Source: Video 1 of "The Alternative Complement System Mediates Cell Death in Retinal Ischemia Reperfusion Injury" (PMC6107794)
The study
The authors use a mouse model in which the pressure inside one eye is raised for 45 min and then allowed to return to normal, and ask whether the complement system plays a part in what happens to the retina afterwards.

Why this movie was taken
It is a check of the surgical model. A needle in the anterior chamber of the left eye of an anaesthetised mouse with a dilated pupil is connected to a saline reservoir; lifting the reservoir raises the eye pressure. This is a single-panel colour video of the fundus (the retina and its blood vessels seen through the pupil), taken with a Micron III retinal camera. It runs from the normal perfusion phase into the phase labelled "Ischemia" in the frame. There is no dye or fluorescent marker; colours are those of the tissue. Mouse strain, frame interval and scale are not stated for this movie.

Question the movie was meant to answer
Does the appearance of the retina and its blood vessels change when the eye pressure is raised, and if so, how and how quickly?

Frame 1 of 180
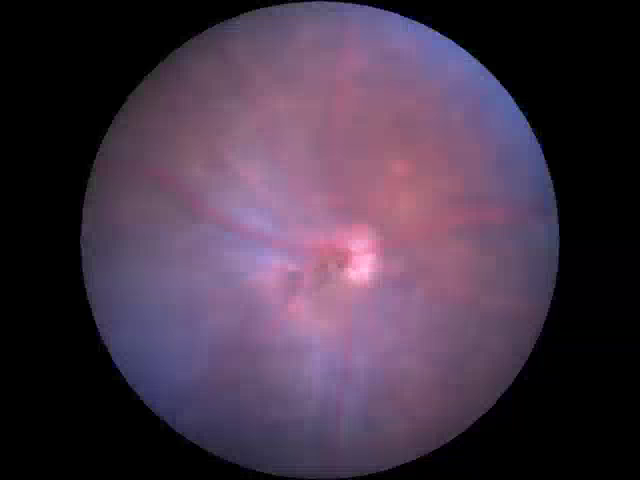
The system is the living mouse retina, seen with the blood that feeds it. The central retinal artery enters at the optic nerve head and branches outward across the inner retina, supplying the ganglion cells and inner layers through capillaries; veins drain back to the same point. The choroid, behind the pigment epithelium, supplies the photoreceptors. Flow in both beds depends on arterial pressure exceeding the pressure inside the eye, which in mice is normally roughly 10–20 mmHg. Retinal veins have internal pressure only slightly above that of the eye, so they are usually easily compressed. Lifting the reservoir should therefore narrow or empty the vessels, and, if eye pressure exceeds arterial pressure, stop flow and deprive the neurons of oxygen and glucose.

At this moment the retina appears perfused, consistent with the normal phase. Blood fills vessels radiating from the bright nerve head, including a broad trunk on each side of it and traces of finer branches, and haemoglobin tints much of the fundus, probably with a choroidal contribution. The tint is uneven, partly from illumination and haze, so local paleness cannot be read as poor perfusion. Arteries and veins are not reliably separable here, and a still frame shows blood content rather than flow. This is the baseline for judging any blanching.

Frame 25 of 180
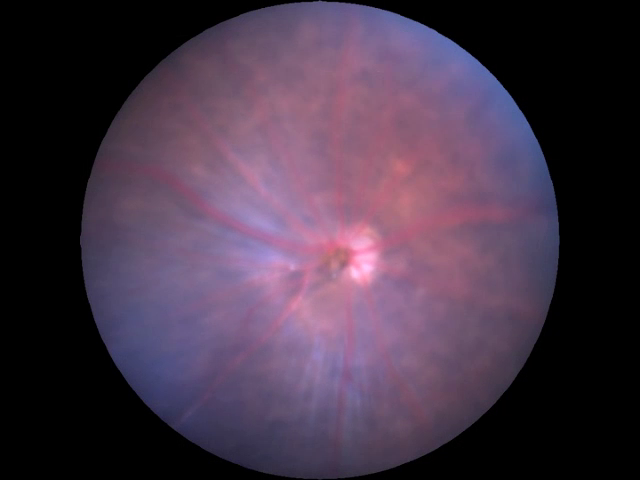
The retina shows no sign of ischemia yet: blood still fills the vessels out to the edge of the view, and the background keeps its haemoglobin tint, as expected while perfusion pressure exceeds eye pressure. The finer vessels seem to appear only because the image sharpens as the video starts, so they should not be read as filling or dilation.

The baseline is now better defined. The two broad trunks leave the nerve head on opposite sides, with many thinner branches radiating between them. The broad ones are probably veins, which in mice are generally wider than arteries and, having the lowest pressure, might be expected to be squeezed first. Pale streaks converging on the nerve head are probably bundles of ganglion-cell axons, which scatter light; these neurons depend on the inner retinal supply. The mottling between vessels probably comes from the pigment epithelium and choroid, giving a reference for choroidal blanching.

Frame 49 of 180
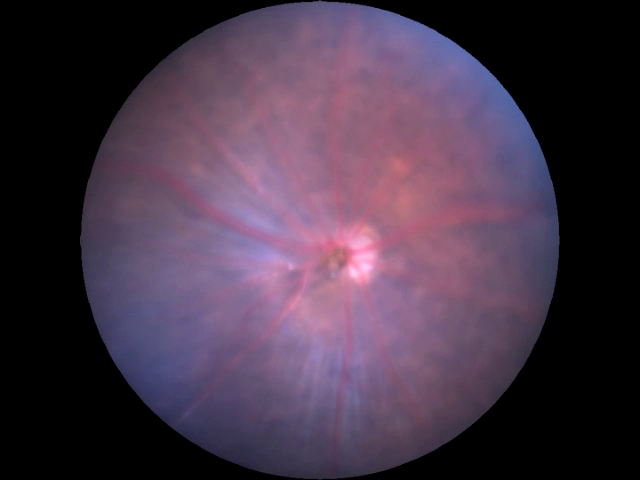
The retina did not visibly change: both its blood supplies still hold their blood, so the eye shows no sign that its pressure has risen enough to empty them. The two broad trunks, probably veins, keep their width and colour from the nerve head outward, and the mottled background keeps its haemoglobin tint. The finer branches fade and return only as the whole image softens and sharpens, probably with breathing or small eye movements, so they are not vessels closing and reopening.

The steady trunks are informative because veins should be among the first vessels to give way under external pressure. A modest rise cannot be excluded, since retinal arterioles can dilate to hold flow nearly constant as perfusion pressure falls (autoregulation), and filled vessels alone do not prove that blood is moving. The simplest reading is that this is still the normal perfusion phase.

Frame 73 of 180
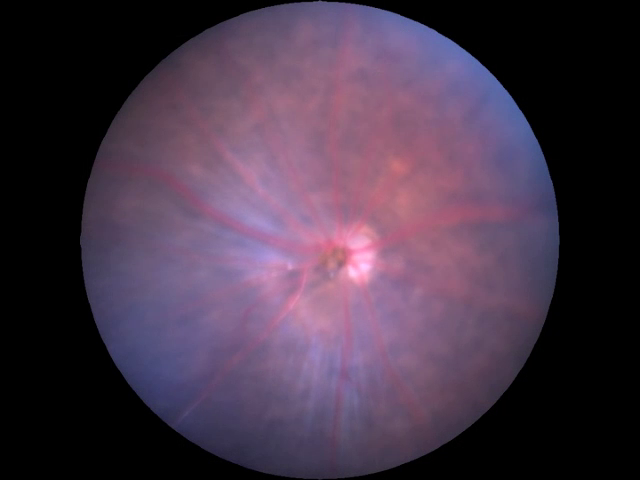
The retina did not visibly change and still looks perfused. The two broad trunks, probably veins, hold their blood and keep their width right up to the nerve head, and the nerve head itself keeps its pink tinge, so its surface vessels have not visibly blanched. The fundus behind them also keeps its haemoglobin tint. Small differences in how clearly the fine branches show come and go with focus, so they are not changes in vessel calibre.

The trunks where they converge on the nerve head are a useful place to watch. Veins leave the eye there and their internal pressure is lowest, so in other eyes rising pressure typically makes them pulsate or collapse at this exit first. No sustained narrowing appears here, although brief pulsation could be missed between sampled frames. Eye pressure has therefore probably not yet overcome venous pressure, and this long, stable baseline would make a later loss of blood hard to attribute to slow drift.

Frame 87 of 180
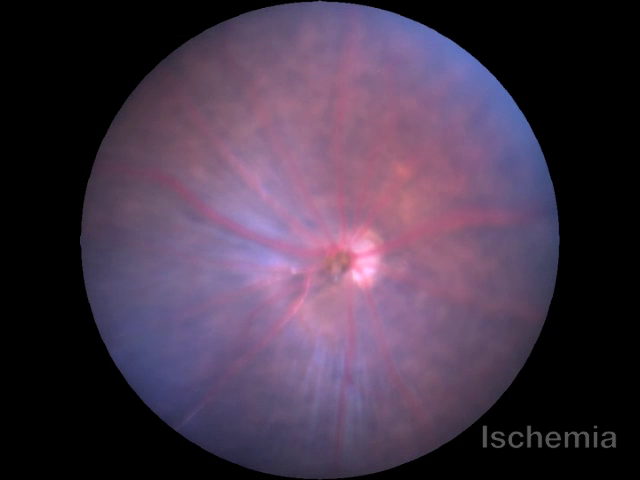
The fundus begins to lose a little of its blood tint as the "Ischemia" label fades in, although the large vessels are still full. The background between vessels kept a steady redness through the whole baseline; from about frame 81 it pales slightly in every sector, on both sides of the nerve head, by roughly 1–3% in its red-to-green ratio. The two broad trunks, the finer branches and the nerve head keep their blood. Small choroidal or retinal capillaries may be giving up blood first as eye pressure starts to climb, but the movie does not report pressure, and a change in lighting cannot be fully excluded.

The fundus also starts to move beyond its regular, probably respiratory, excursions. The globe may be responding to the reservoir or to handling of the needle; the frames cannot separate these. Some delay before larger vessels react is plausible, because saline must enter through a narrow needle and distend the eye before its pressure exceeds that in the vessels. Flow could already have slowed while blood remains trapped, so the label alone does not show that neurons are short of oxygen.

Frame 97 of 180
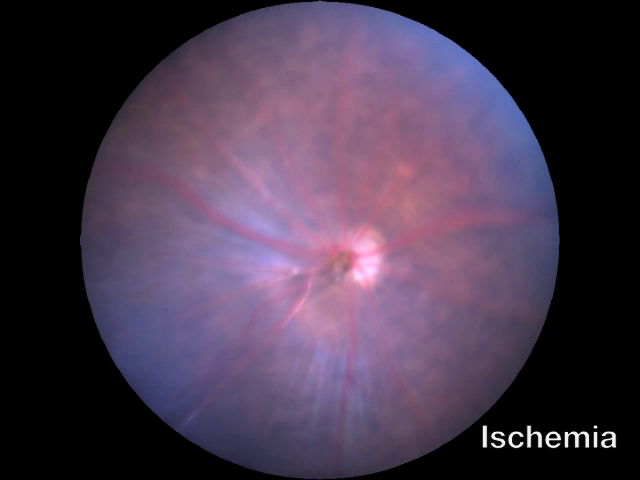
The eye is now losing blood from its smaller vessels while its broad trunks stay full. The fundus background goes on paling in every sector, reaching about 2–6% below its baseline redness. By the end of the interval the finer branches have lost roughly a tenth to a quarter of their contrast and the nerve head has begun to brighten, both within the last frame step. This is not simple defocus, because the broad trunks and axon streaks are no fainter at that moment.

Both trunks, probably veins, hold their blood up to the nerve head and stand out slightly more than before, which may mean mild backing-up or only paler surroundings. If the fading branches are mainly arterioles, inflow is probably starting to fail before the veins have emptied. In other eyes, compression of the venous exit raises pressure upstream and keeps the vein open while flow falls, so full trunks are not evidence of normal flow. The eye has also settled in a new position, beyond its usual rhythmic excursions, consistent with a change in pressure or handling of the needle. The "Ischemia" label now coincides with a real but still small loss of blood.

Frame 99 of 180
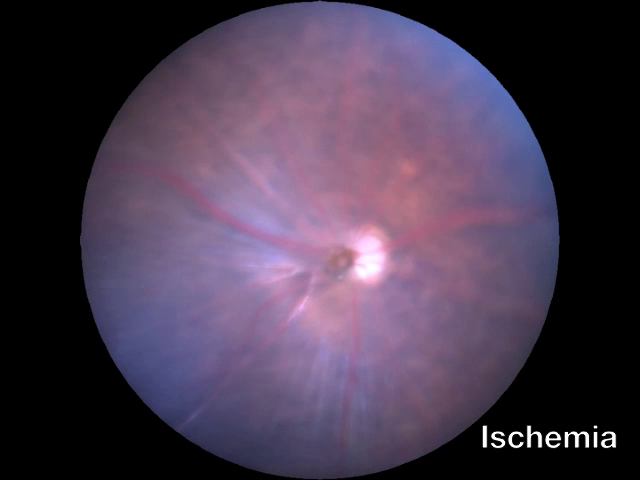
The retina's inflow now appears to fail abruptly: the finer branches and the small vessels of the nerve head lose much of their blood in one frame step, while the broad trunks keep most of theirs. Several branches drop to about half of their baseline contrast, the nerve head whitens sharply, and the vessels on its surface thin to faint lines. Most of these branches are arteries and the trunks are veins, judging from a companion angiogram with the same vessel layout, in which the branches fill before the trunks when flow returns. The trunks pale only slightly beside the disc and hardly at all farther out. Eye pressure has therefore probably overcome pressure in the arteries, not just in the veins, so blood no longer refills them. Defocus alone is unlikely, because axon streaks stay visible and the trunks are spared.

The background loses a little more of its tint in the same step but keeps most of it. The step completes a change already under way at frame 97, and the rhythmic, probably respiratory, motion continues without a break, so a cut in the recording is unlikely. The collapse takes less than half of one such cycle, which points to a rapid pressure effect. Inner retinal neurons are probably losing supply, although residual flow cannot be excluded.

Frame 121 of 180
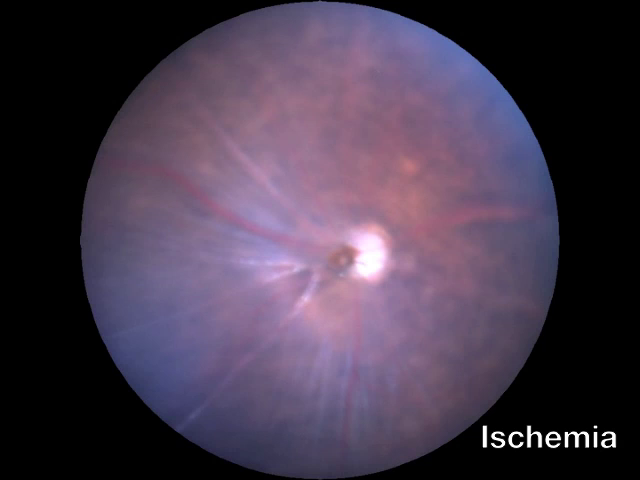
The veins now drain, from the nerve head outward, after the arterial branches have already collapsed. One trunk fades progressively beside the nerve head, losing about two thirds of its contrast there until a pale gap separates it from the disc, while its outermost part keeps its blood almost unchanged. The opposite trunk pales by about a third near the disc and less farther out. The arterial branches sink further, to about a third or two fifths of baseline, and the vessels crossing the disc become fainter still. Axon streaks and background mottling remain visible, so blur alone is unlikely.

A vein pinched only at its exit, with inflow continuing, should swell upstream. Neither trunk does, so little blood is probably arriving from the arteries, and what remains in the veins is squeezed out through the disc or trapped farther out. The background between vessels pales slightly further but keeps most of its tint, so partial blood loss from choroid or capillaries is likely while choroidal flow cannot be judged. Inner retinal ischemia is now more likely, though complete arrest is unproven.

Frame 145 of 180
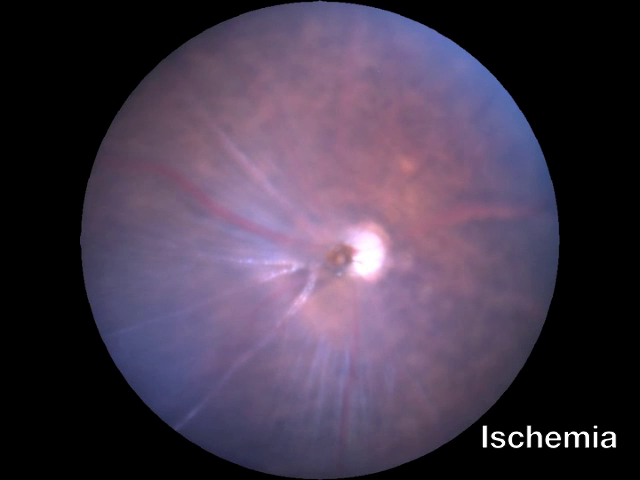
The retina's own circulation stays collapsed while the veins go on draining, more slowly than before. The trunk that had already separated from the nerve head pales further, and its blood-filled part retreats outward: its middle stretch falls from about 70% to half of its baseline contrast while its far end is unchanged. The opposite trunk fades more modestly and still holds a continuous column of blood beyond its pale segment near the disc. The thinner vein running away from the other side of the disc is losing blood too. The disc stays white, and no vessel refills, as would be expected if the pressure in the eye were being held above the pressure needed to reopen them.

The slowing probably means that most of the easily displaced blood has gone. What is left may be trapped between collapsed segments, leaking out through narrow channels, or still creeping along; colour alone cannot separate these. The background pales only slightly more and keeps most of its tint, but stagnant choroidal blood and pigment could both preserve it, so this does not show that the photoreceptors are still supplied. Sustained loss of blood makes inner retinal ischemia more convincing than a brief venous collapse would.

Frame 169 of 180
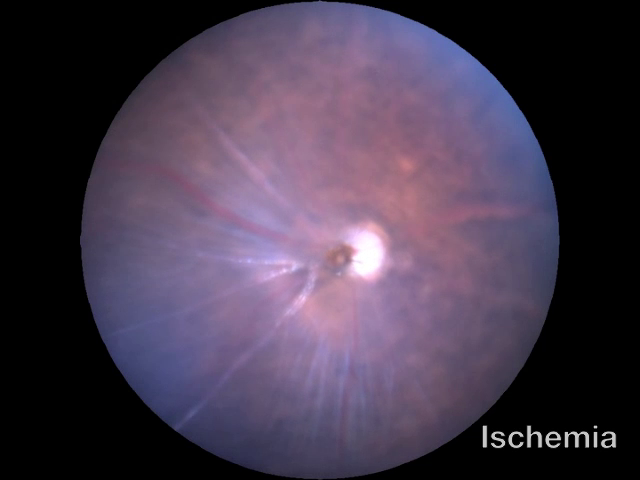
The retina's circulation stays collapsed near the nerve head, with no sign of reperfusion, but its veins have not quite stopped losing blood. The pale gap still separates one trunk from the disc and the blood beyond it retreats a little further; the opposite trunk and the thinner vein on the far side of the disc fade by a few percent of their starting contrast. Arterial branches sink slightly lower still, and the disc stays white. The "Ischemia" label begins to fade, but no vessel refills with it, so the fading probably marks the end of the clip rather than a fall in eye pressure.

Drainage this slow suggests that the forces on the remaining blood are close to balanced, with a little still leaking out through narrowed channels. If arterial inflow were still strong, blood should build up behind the compressed exits and reopen them; its absence favours greatly reduced inflow, though a trickle would look the same. The mottled background is nearly steady and still holds most of its tint, so complete choroidal emptying is not shown, and injury to the neurons cannot be judged from this view.

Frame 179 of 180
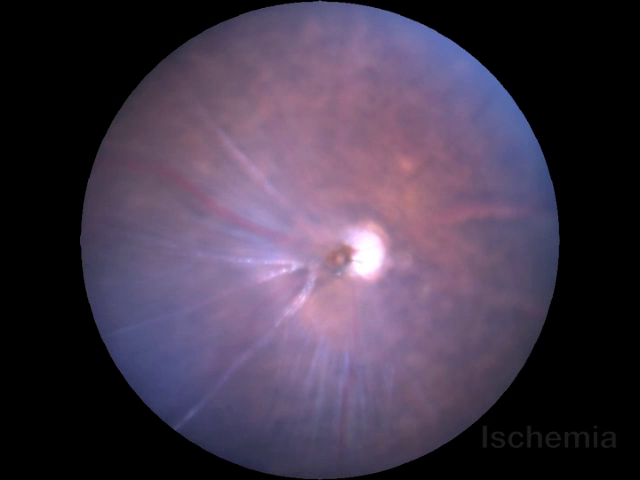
The retina ends the clip with its own circulation still collapsed near the nerve head and at most a trace of further drainage. The disc stays white, one trunk remains cut off from it by the pale gap, and the opposite trunk keeps its column of blood, slightly paler than before. The "Ischemia" label fades almost completely without any vessel refilling, which supports the earlier reading that the fade is an edit and that eye pressure probably remains high.

Over the whole movie, the fundus background paled first and gradually, the arterial branches and nerve head then emptied abruptly, and the veins drained last, from the disc outward and ever more slowly. That sequence fits rising eye pressure that first takes blood from small vessels, then shuts off inflow, and leaves a venous remnant that is trapped or creeping out. It supports a severe fall in inner retinal perfusion, but without a flow tracer it does not prove complete arrest. The background lost only part of its tint, so the extent of choroidal ischemia is unresolved, and reperfusion and neuronal injury lie outside this recording.

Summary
The mouse inner retina is fed and drained by vessels converging on the nerve head, while the choroid supplies the photoreceptors. Both beds depend on blood pressure exceeding eye pressure. To about frame 80 the retina looked steadily perfused. From about frame 81, as the "Ischemia" label was about to fade in, the background between vessels began to pale in every sector and the eye moved beyond its rhythmic, probably respiratory, excursions, with the large vessels still full. At frame 97 the arterial branches and nerve head began to pale, and by 99 several of these branches had lost about half of their contrast and the disc had whitened, while the two broad venous trunks kept most of their blood. The veins then drained from the disc outward: by frame 121 one was cut off from the disc by a pale gap. Drainage slowed after 145 but continued faintly to the end, with no refilling. Upstream veins did not swell, so arterial inflow probably failed first. The background lost about 4–10% of its red-to-green ratio, over a third of this by frame 97, leaving choroidal flow unresolved. The frame interval is unknown, so times are frame numbers only.

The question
The retina and its vessels do change, and the movie answers this clearly: compare frame 73 (pink disc, filled vessels) with 145 and 179 (white disc, most arterial branches gone, veins pale or interrupted). The manner is also clear: gradual paling of the background (from about 81), abrupt loss from arterial branches and disc (97–99), then slow venous drainage (from about 101 to the end). How quickly is answered only partly, because real time and the moment of reservoir lifting are not given and pressure is not shown. The abrupt step takes less than half of one rhythmic motion cycle (about 11 frames, probably one breath), and this rhythm runs on unbroken, so a cut there is unlikely. The model produces severe retinal vessel emptying, but complete arrest of flow, full choroidal ischemia and reperfusion are not shown here.

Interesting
1. Arteries empty before veins. Arterial branches lose blood in one step, while both trunks and a thinner vein below the disc still hold some at frame 179. A companion angiogram with the same vessel layout fills the branches before the trunks on reperfusion, which identifies them. The order is clear; arteries probably empty because inflow stops, while venous blood is trapped or drains through narrowed exits. Fluorescein angiography or OCT angiography during stepped pressure could separate residual flow from stasis.

2. Pale streaks near the disc become more conspicuous, and one lies along a formerly blood-filled artery (73 versus 145). They could be axon bundles unmasked by blood loss, or an emptied artery's reflective wall. I am fairly sure of the change, unsure of the identity. OCT with later staining of axons and vessel walls would tell.

3. The background pales some 16 frames before the arterial branches do. Choroidal or retinal capillaries may yield blood at lower pressure, but lighting may shift as the eye moves, so the cause is uncertain. Breathing movements of the baseline eye barely altered this signal, which favours blood loss. Depth-resolved OCT angiography with recorded eye pressure would test which bed responds first.

